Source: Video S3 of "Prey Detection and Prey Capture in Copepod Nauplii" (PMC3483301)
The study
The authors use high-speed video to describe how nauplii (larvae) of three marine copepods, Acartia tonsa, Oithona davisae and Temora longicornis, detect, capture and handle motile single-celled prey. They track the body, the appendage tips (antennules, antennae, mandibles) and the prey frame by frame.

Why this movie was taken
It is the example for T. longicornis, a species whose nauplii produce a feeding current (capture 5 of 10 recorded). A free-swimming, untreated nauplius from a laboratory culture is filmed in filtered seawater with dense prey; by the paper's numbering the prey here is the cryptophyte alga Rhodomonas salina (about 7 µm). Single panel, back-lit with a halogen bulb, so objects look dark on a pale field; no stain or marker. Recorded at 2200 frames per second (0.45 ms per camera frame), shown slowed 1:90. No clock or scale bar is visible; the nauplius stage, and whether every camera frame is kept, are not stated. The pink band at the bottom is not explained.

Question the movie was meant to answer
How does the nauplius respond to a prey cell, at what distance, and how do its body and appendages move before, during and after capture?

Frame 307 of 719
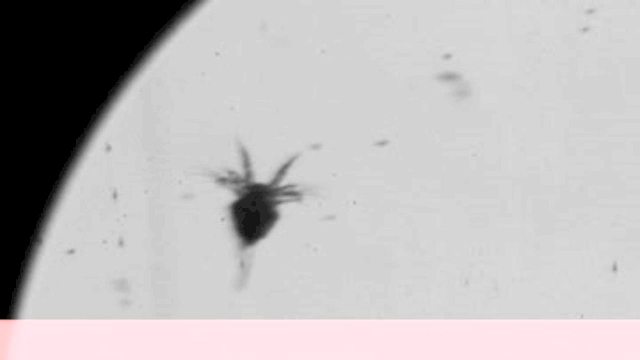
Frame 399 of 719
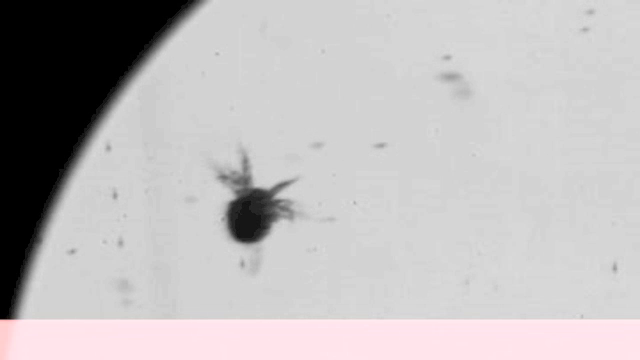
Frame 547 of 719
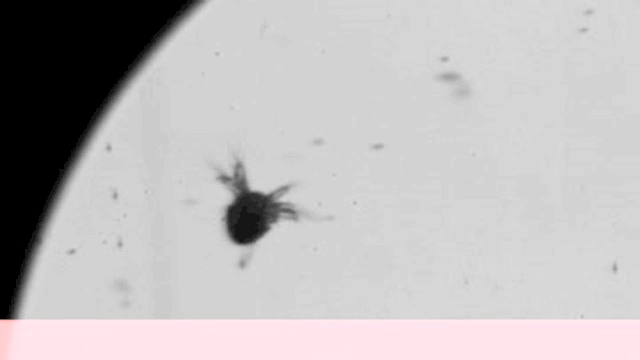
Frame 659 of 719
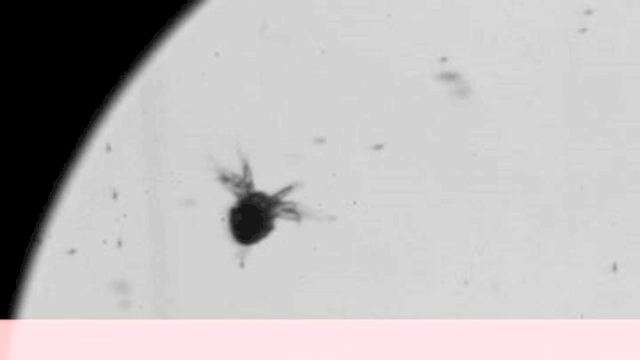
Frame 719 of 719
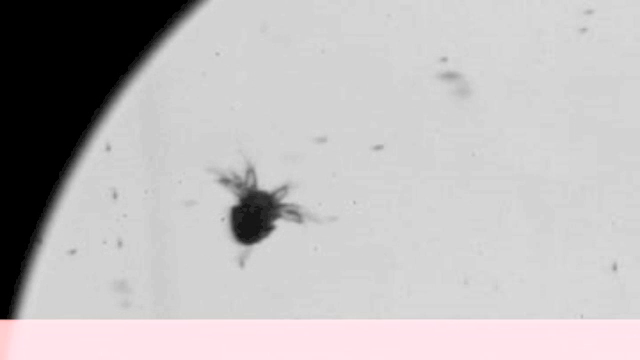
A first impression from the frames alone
A temporary rise in limb beat rate outlasts the turn by many beats and then relaxes. The beat period falls from about 21 ms to about 14-16 ms after the turn, then lengthens through 18-20 ms to about 21-24 ms by the end, if every camera frame is kept. The kymograph supports this with closer ripples after the turn that later spread out. The turn itself takes about 7 ms and the changed posture persists, so rate and posture are regulated on different time scales. Prey handling, arousal after touch and changed load on the limbs could each explain it.

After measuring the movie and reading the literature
Copepod larva beats limbs faster after prey-capture turn
In the one filmed capture, a copepod larva that swung round as it took an alga beat its limbs faster for about seven strokes (roughly 100 thousandths of a second), then slowed unevenly to nearly its old rate while its body stayed in a new pose.

No prey-free turn, rejection or second Temora capture exists in the available movies, so the cause cannot be tested. What follows rests on one animal and one capture.

Before the turn the limbs beat with great regularity, every 46-48 frames or 21-22 ms. Near frame 309 the nauplius swings. The next stroke takes 12 ms; the following ones 16, 16, 15, 16 and 14 ms, then 18, 19, 20 and 21 ms. Nine of ten strokes after the turn are shorter than any of five interior strokes before it. The first reader's observation is thus real, but the slowing is uneven, with a second quick phase near frames 480-530, there is no clear overshoot, and one of four limb signals loses its rhythm for a time.

The timing is sound to about frame 594: Fig. 8's frame numbers and Fig. 7D's cycles match the movie. Two drifting cells show no jump later, which excludes large gaps only.

The source paper holds much of this in its plots. Fig. 7C-D shows the shortening from about 21 ms to 12-18 ms, although the text gives a single 30 Hz and describes no change of rate. Fig. 3D shows handling strokes of Acartia lengthening from about 6 to over 10 ms. Both Acartia clips slow as well. Against a general rule, Fig. 5D shows steady Oithona handling near 7 ms and neither Oithona clip shows clear slowing.

The likeliest reading is a capture-and-handling rhythm that fades. A prey-independent after-effect of the turn remains a serious rival, because the first stroke is close to the known 90 Hz jump rate; swimming is about 40 Hz in the companion paper. Touch arousal is less firmly excluded than I first wrote: the cell clearly overlaps the antennule for only about 35 ms before the turn, contact with setae is not resolved, and it shifts to the outer side of the antennule just before the turn. Smaller strokes alone do not explain the rate, since stroke signal remains low as the rate recovers.

Rate nearly returns while body aspect does not, but body angle keeps drifting as the rate slows. Separate regulation of rate and posture is therefore a description, not a result.

What is new is modest: a measured return of beat rate in one Temora capture, of a kind the paper already plots for Acartia.

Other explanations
Motor after-effect of the turn or jump, independent of prey. For: first stroke 12 ms (about 85 Hz) is near the 90 Hz jump rate of this species (PMC3480368); Acartia also slows after attack. Against: second quickening about 100 ms later. Test needed, not available: prey-free turns. Probability 0.28.
Arousal by touch. Against: the cell overlaps the right antennule in projection from about frame 227 to 303 (roughly 35 ms) with the period still 47-49 frames. For: a visible gap from the shaft remains at 159-175 and 211-219, setal contact is unresolved, and the cell moves to the outer side of the antennule at 291-303, just before the turn, so a new touch there may be the trigger. My earlier statement of more than 50 ms of contact was too strong. Probability 0.12.
Changed load or stroke size. For: signal amplitude falls from about 29-31 to 18-27 per beat. Against: amplitude is still 23-24 when rate has nearly recovered; within post-turn beats period and amplitude correlate at only -0.34 (n = 10), opposite in sign to 'smaller is quicker'. The measure depends on view. Probability 0.08.
Uneven frame dropping. Against: Fig. 8, Fig. 7 and smooth cell drift. Probability 0.02.

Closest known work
Nearest: PMC3483301 itself (opened). Same: the rise for this event in Fig. 7C-D and a slowing handling rate in Acartia in Fig. 3D. Different: neither is described in the text, and the Temora return is mostly beyond the plot.
PMC3480368 (passages opened): T. longicornis nauplii swim at about 40 Hz and jump at about 90 Hz. Same: slow and fast beating in this species. Different: spontaneous behaviour, no post-capture time course in passages read.
PMC3356345 (passages opened): adult Acartia tonsa beat at about 60 Hz across diets. PMC6882890 (passages opened): adult Leptodiaptomus mouthparts at 34-35 Hz.
Left as new: only the quantified return, with its second quickening, in one Temora capture, and its mismatch with posture.

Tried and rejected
Frame dropping. Box or centring artefact. Stroke size alone. A second prey contact behind the 480-530 quickening: none seen, but a 7 micrometre cell among limbs could be missed.
Failed or limited measures: first background-cell boxes failed, replaced by a local tracker; the prey tracker jumped to the antennule after about frame 100, so prey contact is judged by eye only; tracking lost both second clips in a check, repeated in a check (S1b still lost 19 of 113 frames; S2b tracked, beats unresolved after about frame 340). Figure values read by eye. Only every second frame decoded, so timing is good to about 1 ms.

